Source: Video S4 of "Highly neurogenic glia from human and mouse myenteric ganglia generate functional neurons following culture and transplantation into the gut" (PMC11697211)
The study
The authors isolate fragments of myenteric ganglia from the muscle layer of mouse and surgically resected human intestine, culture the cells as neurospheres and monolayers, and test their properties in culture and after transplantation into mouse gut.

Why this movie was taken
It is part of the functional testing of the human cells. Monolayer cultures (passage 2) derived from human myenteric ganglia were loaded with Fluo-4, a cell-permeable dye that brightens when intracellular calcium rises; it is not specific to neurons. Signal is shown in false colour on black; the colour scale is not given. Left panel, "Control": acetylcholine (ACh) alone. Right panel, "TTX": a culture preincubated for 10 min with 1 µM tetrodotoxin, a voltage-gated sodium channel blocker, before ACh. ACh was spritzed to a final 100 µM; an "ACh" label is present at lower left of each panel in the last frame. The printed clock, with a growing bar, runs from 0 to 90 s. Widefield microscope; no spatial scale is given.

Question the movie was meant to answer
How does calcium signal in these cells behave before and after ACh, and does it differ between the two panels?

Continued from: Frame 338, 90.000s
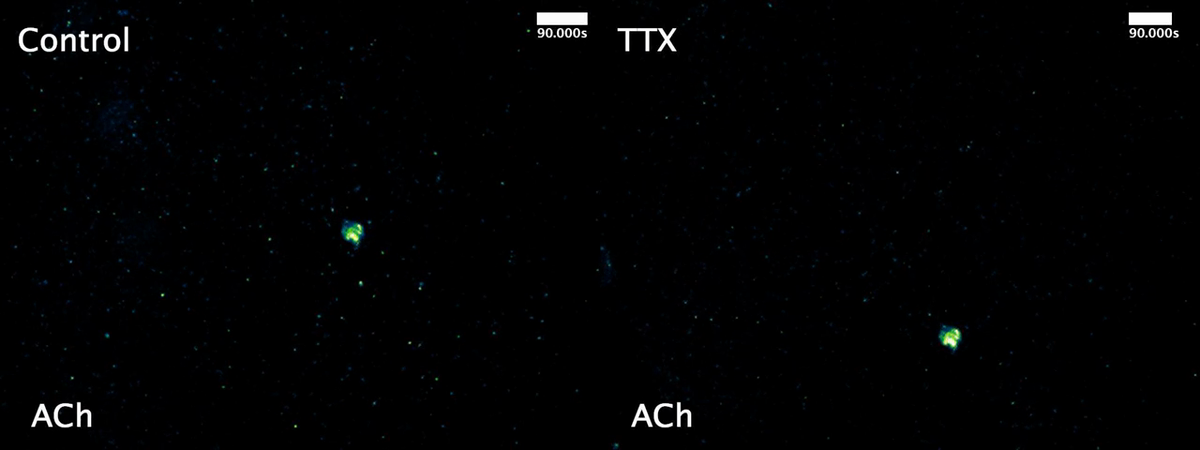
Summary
In enteric neurons, ACh opens nicotinic receptors, the membrane depolarises, and sodium spikes can then open calcium channels; muscarinic receptors can instead release stored calcium. The clump and surrounding points match between panels, so both most likely show the same human cells recorded twice, in an unstated order. From 0 to 30 s the control is quiet, while with TTX about 18 scattered cells each show a spontaneous rise of a few seconds. The ACh label appears at 30.0 s. Control cells begin to brighten at about 33–34 s, and scattered cells are lit across the culture by 34.8 s, with no clear front, so each probably responds to ACh directly; the clump's signal nearly doubles more slowly. Many hold raised calcium beyond 60 s, then recover one by one, many with renewed brief rises from about 50 s onwards. With TTX, only about a dozen cells rise, mostly between 35 and 42 s and briefly, and the clump gains about a fifth. Sodium spikes therefore probably carry or amplify most of the control response, with a small TTX-resistant part, although Fluo-4 does not identify the responders.

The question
Before ACh, control cells show no clear calcium activity (0 and 29.6 s), while TTX-treated cells show isolated transients (23.2 s). After ACh, many control cells show a prolonged rise (34.8 and 38.0 s), still widespread at 60.8 s and mostly recovered at 90.0 s. With TTX the response is sparse and brief (38.0 s) and has ended by 49.6 s. Of about 170 control responders that can be located in the TTX panel, only about 11 show a clear rise after ACh there. The movie answers clearly how calcium behaves and that the panels differ. It answers only partly why. Matching cells make unequal density or loading a poor explanation, and the small response with TTX suggests that ACh arrived. But recording order is unknown, so receptors desensitised by an earlier ACh exposure could contribute, as could a weaker ACh dose. There is one field and no later stimulus, washout or cell marker.

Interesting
1. Control cells hold calcium for tens of seconds, then switch off at different moments, and about a third rise again, some more than once. Repetitive firing that breaks into bursts could do this; so could calcium entry or oscillating store release. I am confident of the timing, unsure of the cause. Adding TTX or calcium-free medium during the plateau, alongside patch recording, would separate these.

2. Cells under TTX show spontaneous transients before ACh, a short cluster of rises after it, and then near silence. Most of the cells that fire with TTX also answer ACh in the control. TTX-resistant sodium channels, L-type calcium channels or store release could drive them; TTX-resistant enteric calcium activity is known in mouse (PMC8365335, PMC11363105). I am confident that the events are real, unsure why only the TTX recording shows them. Reversing the recording order, and adding nicardipine, hexamethonium or atropine, would test this.

3. The clump is bright before ACh, nearly doubles after it in the control, and rises only slowly by about a fifth with TTX. It is thus at least partly living and responsive, as cell clusters are in another ACh recording from this study. Its slow climb could be ACh penetrating a thick cluster, or TTX-resistant signalling in glia or progenitors. Confidence in the rise is high for the control, moderate for TTX, where a focus shift could contribute. Ratiometric imaging, then staining for HuC/D and S100β, would help.

